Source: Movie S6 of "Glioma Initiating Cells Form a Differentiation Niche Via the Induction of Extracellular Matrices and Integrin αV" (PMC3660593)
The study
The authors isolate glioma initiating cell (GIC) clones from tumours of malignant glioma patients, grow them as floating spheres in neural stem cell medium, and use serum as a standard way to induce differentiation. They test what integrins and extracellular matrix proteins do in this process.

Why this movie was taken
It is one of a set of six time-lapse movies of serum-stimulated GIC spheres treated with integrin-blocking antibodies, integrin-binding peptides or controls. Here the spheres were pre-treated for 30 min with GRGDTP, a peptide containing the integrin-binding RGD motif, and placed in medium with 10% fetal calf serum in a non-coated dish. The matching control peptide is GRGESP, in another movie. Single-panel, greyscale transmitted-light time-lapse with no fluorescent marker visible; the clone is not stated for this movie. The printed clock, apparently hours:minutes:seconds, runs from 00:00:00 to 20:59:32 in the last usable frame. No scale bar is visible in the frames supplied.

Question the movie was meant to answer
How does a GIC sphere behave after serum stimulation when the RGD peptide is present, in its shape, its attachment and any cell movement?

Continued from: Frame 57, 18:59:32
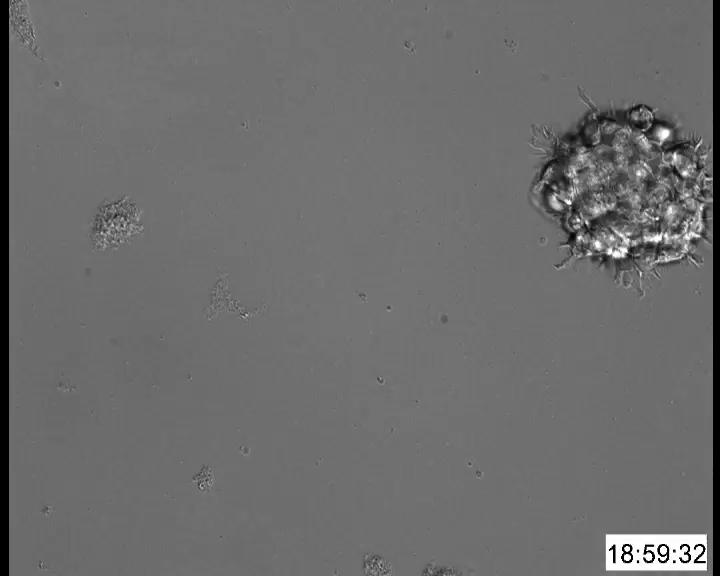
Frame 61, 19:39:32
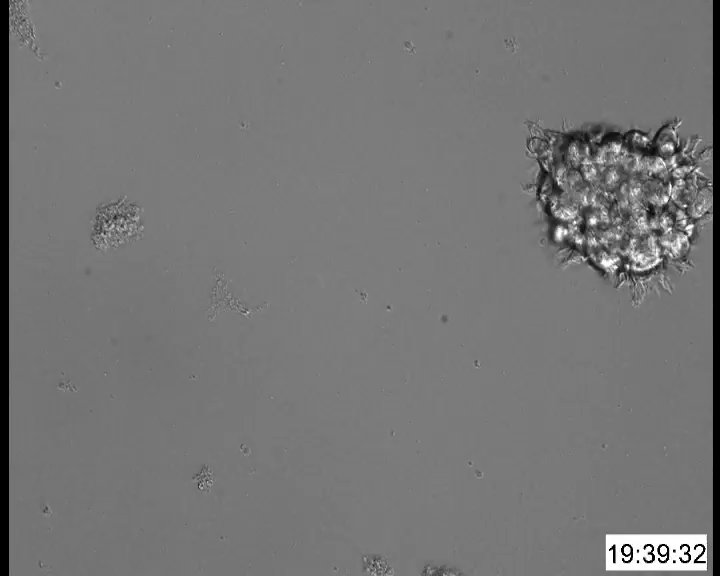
The sphere's base still seems held at a few places, while the cells above keep rearranging or tilting. The spiky tuft on the upper flank and the group of processes at the lower rim keep nearly the same positions at every ten-minute step, even as the surface pattern changes and a small loose particle drifts by about half a sphere diameter. Weak contacts could resist such drift, through RGD-independent receptors or integrins that escaped the peptide.

The pale border left by the fan is gone by about 19:30 without re-expanding, so that sheet was transient. The lower processes instead became a denser row of filopodia, and the upper tuft now includes a rounded loop, either a small cell or membrane between spikes.

The round cell on the top rim, recognisable by a spike tuft on its shoulder, moved along the rim by about an eighth of the sphere's diameter in forty minutes, ending at the upper corner. It travelled while the tuft and lower processes stayed put, so individual cells seem to shift over a held base, though local tilt could contribute. The outline is squarer, with spiked cells at its upper corners, as tension between held points could produce. No cell has visibly spread stably or left the sphere.

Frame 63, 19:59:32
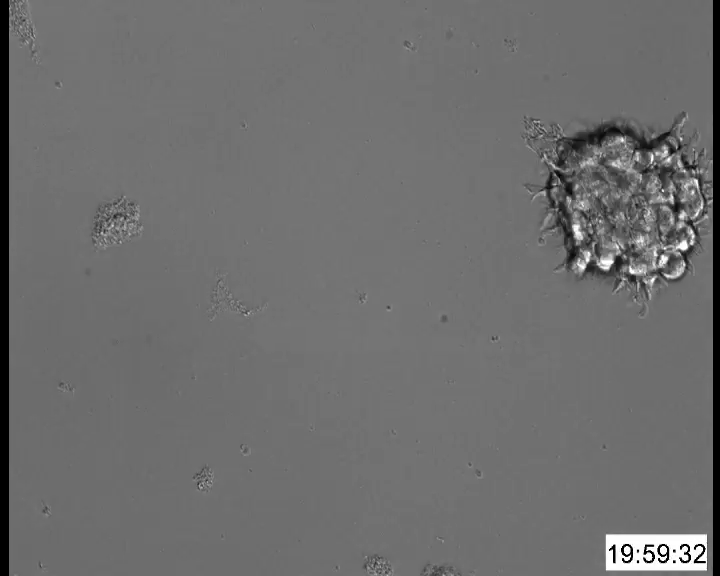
The sphere's body has drawn in slightly between its outlying contacts rather than spreading over them. The processes on the left flank and at the upper corners keep nearly the same places, while the rim beside the left flank moves inward, mostly in the second ten minutes, leaving several spikes standing clear. They look like retraction fibres, actin-containing strands left when a cell body pulls back from points that still hold. Contraction or cell rearrangement could do this, although tilt or a focus change could also expose them.

The loop in the upper-left tuft lasted ten minutes, then gave way to a crumpled, ribbed patch joined to the sphere by a narrow strand. Ruffling membrane between filopodia now fits better than the small cell I offered as an alternative, unless debris is caught there. The opposite corner's spiked cell now shows a longer, tapered process, and the lower row has become fewer, separate spikes, one thin and hooked.

Protrusions therefore keep remodelling around weak holds, with no stable lamella or departing cell visible.

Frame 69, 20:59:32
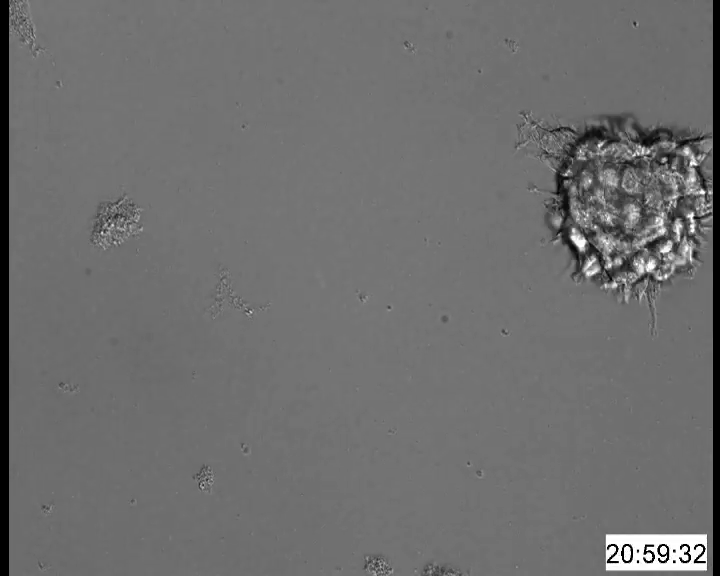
The sphere's margin keeps extending and withdrawing thin processes, while the body stays rounded and gains no broad footing. The upper-left patch has opened into a branched mesh of strands that holds its place and reaches slightly farther out. My "ruffling membrane" reading therefore fits less well than branched filopodia and retraction fibres, perhaps with matrix or caught debris.

At the opposite upper corner, a process lengthened until about 20:19, thinned to a beaded thread by 20:29, then was lost from view, probably retracted or detached. From the lower rim, a short spike became a straight, slender process nearly a third of the sphere's diameter long by 20:49, and it persists. Actin polymerisation could drive this growth, with weak RGD-independent or incompletely blocked adhesion steadying its tip.

The surface cells still change pattern through rearrangement or tilt. After 21 hours, GRGDTP-treated cells remain active and cohesive, without a stable lamella or visible outward migration. In the companion GRGESP movie, long arms of cells have left the sphere by this time, so the difference points to RGD-dependent adhesion, within the limits of one sphere each.

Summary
Glioma initiating cells cohere as a floating sphere. Serum activates their actin and supplies matrix proteins that integrins could use for grip; GRGDTP should occupy RGD-binding integrins. At 00:00 the sphere was compact and smooth apart from a few rim bulges. By about two hours rim cells had spikes, probably filopodia, which were present throughout. The sphere drifted about 1.7 diameters net by 10:30, pivoted almost on the spot until about 11:20, as a fibre caught on its rim showed, and over the rest of the movie ended only about a quarter of a diameter from its 10:30 position. Its surface cells kept changing pattern, through rearrangement or tilt, and became rounded and distinct but stayed joined.

A blurred stub held one place at the lower flank from about 12:20, and several projections did so by 15:00. Refocusing at 17:49 showed the clearest to be a forked cell process near dish level, so weak attachment probably began hours before. One cell widened a fan-like sheet by 18:19, which narrowed and was gone by 19:30. Processes continued to extend and withdraw; by 20:59 a branched mesh and a long, slender process projected from a still-rounded body.

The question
With GRGDTP present, the serum-stimulated sphere stayed rounded and cohesive, made active protrusions, and gained at most weak, local contacts. It moved as a whole early on, but no cell visibly migrated out and no lamella lasted. The GRGESP sphere was likewise rounded and mobile for the first hours, settled by about 10:30, had projections by 13:00 and long arms of cells by 17:20. The spheres given control IgG or DGEA also spread, while the αv-antibody sphere stayed rounded, with thin processes late. The difference therefore lies in the step from settling to spreading and supports a need for RGD-binding, probably αv-class, integrins. It rests on one sphere per condition; adhesion is inferred, early focus was high, and the right flank finally reaches the image edge.

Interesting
Protrusion and lasting spreading appear separable. Filopodia persisted and a sheet formed, but it withdrew (17:59 to 19:30), perhaps because traction failed. I am confident of the sequence, less of the cause. Labelled actin and paxillin, with traction microscopy, would test it.

Held processes appeared well before the refocus, about when the GRGESP sphere was spreading. They could use laminin- or collagen-binding integrins, or reflect peptide loss or new matrix. Some earlier blurred sites could be debris. Interference reflection microscopy, peptide replenishment and β1-blocking antibody could distinguish these.

The sphere became cobbled, and its projected diameter grew by roughly 7% between 02:10 and 11:40 and about 15% by 16:00. Weaker cell–cell contacts, cortical tension, cell swelling or proliferation could contribute; flattening or orientation could mimic growth. I am fairly sure of the cobbling, and only modestly sure that volume grew. Three-dimensional imaging with membrane and cadherin labels, EdU and myosin inhibition would help.

